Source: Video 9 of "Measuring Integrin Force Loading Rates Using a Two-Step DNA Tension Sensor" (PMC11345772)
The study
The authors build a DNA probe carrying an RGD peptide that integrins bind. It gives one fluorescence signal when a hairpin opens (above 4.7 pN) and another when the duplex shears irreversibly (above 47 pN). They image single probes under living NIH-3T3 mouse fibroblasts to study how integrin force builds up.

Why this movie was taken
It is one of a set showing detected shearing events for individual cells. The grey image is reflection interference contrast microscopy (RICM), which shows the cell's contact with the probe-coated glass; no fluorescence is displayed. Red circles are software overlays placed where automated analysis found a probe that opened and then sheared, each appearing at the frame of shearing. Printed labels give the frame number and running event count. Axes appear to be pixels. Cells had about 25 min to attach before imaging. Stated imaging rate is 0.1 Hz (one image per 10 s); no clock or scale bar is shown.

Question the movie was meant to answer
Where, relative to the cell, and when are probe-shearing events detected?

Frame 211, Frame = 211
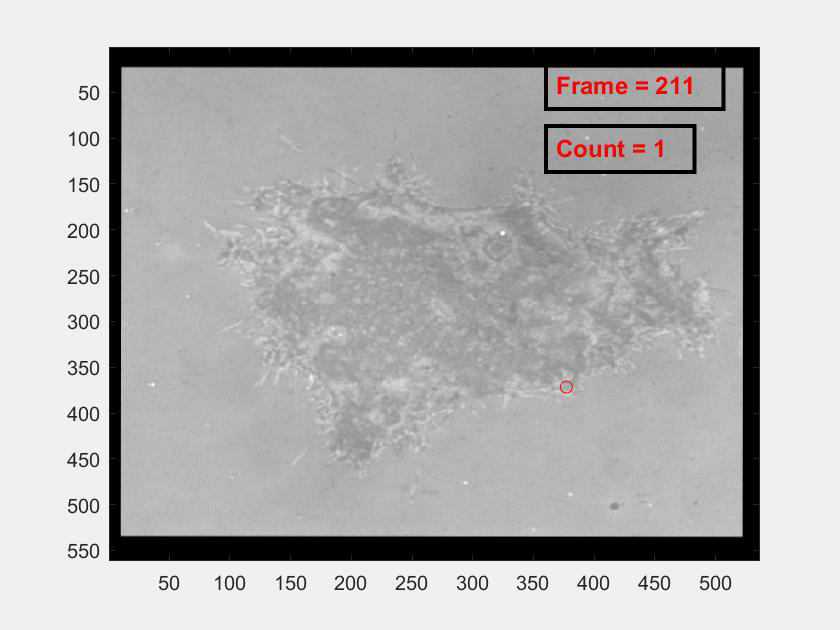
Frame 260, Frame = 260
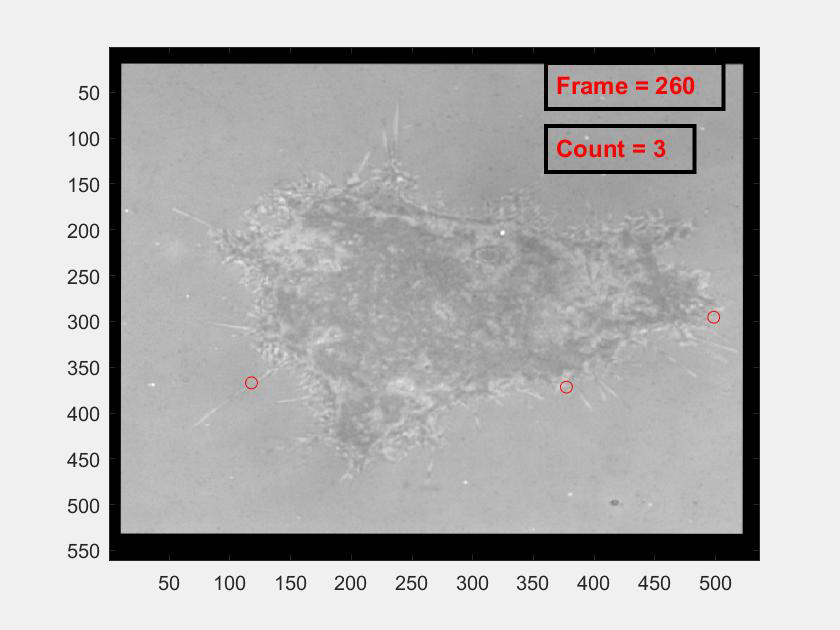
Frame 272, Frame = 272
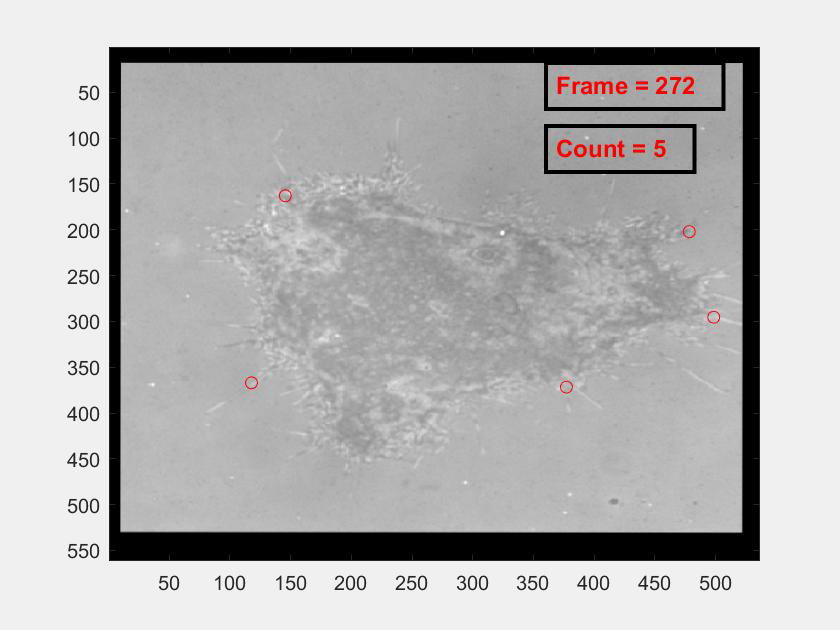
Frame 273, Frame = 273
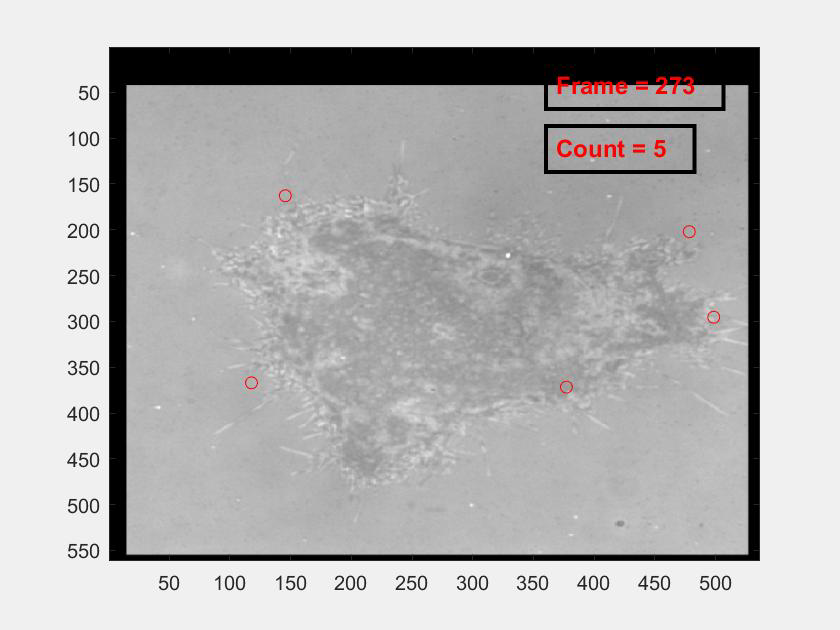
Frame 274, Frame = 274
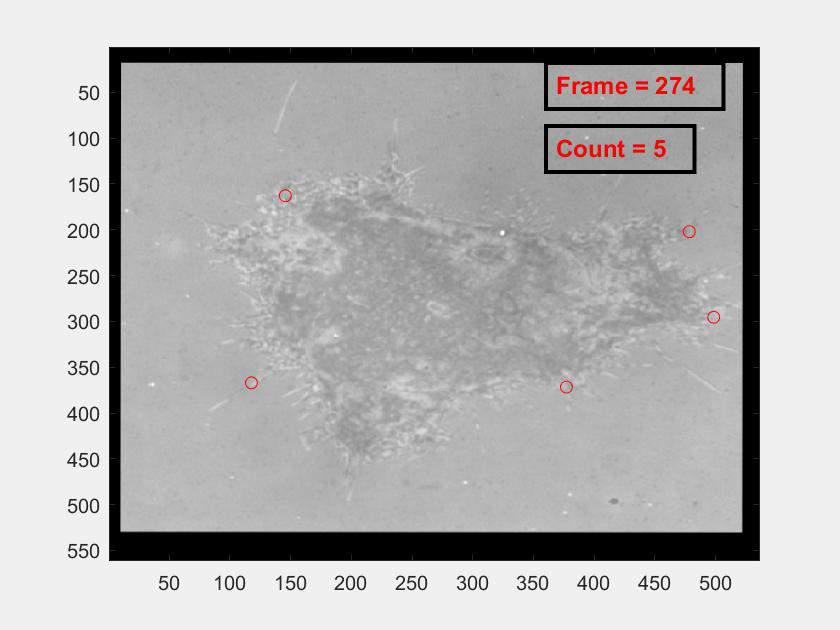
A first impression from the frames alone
Shears come as one accelerating burst that then stops. Frames show: the counter is silent for 208 frames, then events fall at 209, 237, 250, 261 and 269 (gaps of 28, 13, 11 and 8 frames), then none for 117 frames. If five events fell independently and uniformly over 386 frames, all landing within about 60 frames would have a chance of roughly 0.3%, although the window was chosen after seeing the data. The sites are on different corners, so one local adhesion failing repeatedly does not explain it. Inference: a transient cell-wide rise in contractility or actin flow, or a shared change in detection sensitivity.

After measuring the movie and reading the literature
Five shear events cluster mid-movie, probably uneven sampling
In one fibroblast all five detected high-force integrin events fell within about ten minutes of an hour-long movie, but none of five other cells showed the same pattern, and five events are too few to tell a real force burst from selective scoring or luck.

First, what cannot be tested. The contractility explanation needs shears divided by open probes per frame, fluorescence background and a contractility reporter. The movie shows none of these.

What is seen: in this one cell, 5 of 5 red rings appear between frames 209 and 269 (209, 237, 250, 261, 269), about 10 minutes of a roughly 64-minute record. They are at separate places on the rim or its filopodia, so one failing adhesion is not the cause. The pattern recurs in 0 of 5 other movies.

How surprising is this? Five random times over 386 frames span 60 or less with probability 0.0026, already allowing for any window position. It becomes 0.02 for one of eight cells, and three other statistics on the same times give 0.06, 0.07 and 0.12. 'Accelerating' adds little: four gaps fall in order one time in 24, and a 2-frame timing error, which the scorer tolerates, breaks the order in more than half of draws.

A constant rate may be too strict a baseline. Of five other cells, cell 1 is humped and cell 5 front-loaded; cells 3, 4 and 6 do not reject a constant rate but have only 3 to 9 events. Against my reading, thinning cells 1 and 3 to five events almost never gives so compact a run (1.1% and none); only cell 5 does (21%), and cell 5 has a registration jump inside its cluster.

For a partner signal I measured the RICM image. Close contact rises slowly from about frame 150, but circular-shift tests give p = 0.10 and 0.19, and its traces disagree on the peak. Filopodial signal, edge turnover, area and noise are not significant, two of them being weak measurements. Across cells, dark contact reaches uncorrected p < 0.05 in 1 of 6. RICM background and drift are steady through the burst. One-frame registration errors at 32 and 273 miss every event, though 273 is four frames after the last. Fluorescence detectability stays unknown.

The source publishes the event times in this movie, but in the text, Figs 3 and 4, Fig. S25 and SI passages I read, it does not analyse clustering. Several supplementary images and videos were not viewed. Time-varying integrin force is already described (review PMC11950791).

Commitment: the clustering in the counter is real; 'accelerating' and 'stops' are over-read; the mechanism is untested. Most likely (about 65%, judgement) this is sparse, selective sampling of a constant or slowly varying rate; a true cell-wide burst is about 10-12%.

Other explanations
(1) Transient cell-wide rise in contractility or actin flow, about 0.12. No direct test possible; RICM is not a force readout. For: sites spread around the rim; close-contact dark area rises from about frame 150. Against: 0 of 5 RICM measures in this cell is significant by circular shift: close contact p = 0.10 (a second measure of it, a check, p = 0.19), edge turnover 0.24, area 0.37, noise 0.46, filopodial signal 0.50. Area and edge turnover have segmentation jumps, so those two are weak tests. Dark fraction against shears is uncorrected p < 0.05 in 1 of 6 cells (cell 5, 0.041), range 0.04 to 0.66. (2) Changing detection sensitivity or probes at risk, about 0.2. For: openings and fluorescence background are not shown, probes bleach, and some were sheared before imaging. Against, but only indirectly because RICM is not the fluorescence channel: RICM background is flat (about 172-175), there is no focus step apart from the rings themselves, drift is slow during the burst, and cell 5 scored many events during much faster drift. (3) Registration artefact making false events, about 0.03: none of the five event frames is misregistered; the one-frame glitches are at 32 and 273. Frame 273 does fall 4 frames after the last event, and an effect on trace fitting cannot be checked. In cell 5 a 24-pixel border jump at frame 22 falls within its event cluster, so an artefact there is open and cell 5 is a weaker comparator.

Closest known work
Nearest opened besides the source: PMC11950791 (review, selected passages), which says hairpin probes can capture temporal oscillations of integrin tension (citing Zhang 2014) and that ForceChrono force dynamics differ between the first 20 min and 8 h. Same: integrin force varies in time. Different: no cell-wide burst of shear events in the passages read. PMC11345772 (source, opened): same events, no clustering analysis found. PMC5109487, PMC9000090, PMC5477492 (search abstracts only, checks, not opened): tension outside focal adhesions, pulsatile actomyosin model, RhoA-driven traction. What is left as new is only the uneven timing of five events in one cell.

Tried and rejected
Total red-pixel count (noisy); replaced by ring template and persistence. Count-label change detection missed most events. The ring list for cell 5 had 35 entries against a printed 33, so about two are false or duplicate; I did not rerun the test with 33, but 26 of 35 fall in the first fifth of the movie, so front-loading should survive (inference). Cell 1 was decoded every second frame; one duplicate ring at 61 was removed, leaving 40, which matches the printed count. Apparent focus steps at events are the rings. Cell area by texture was unreliable. The close-contact traces disagree on when the peak falls (about 205 in a check, a plateau to about 320), which weakens any link to the burst.

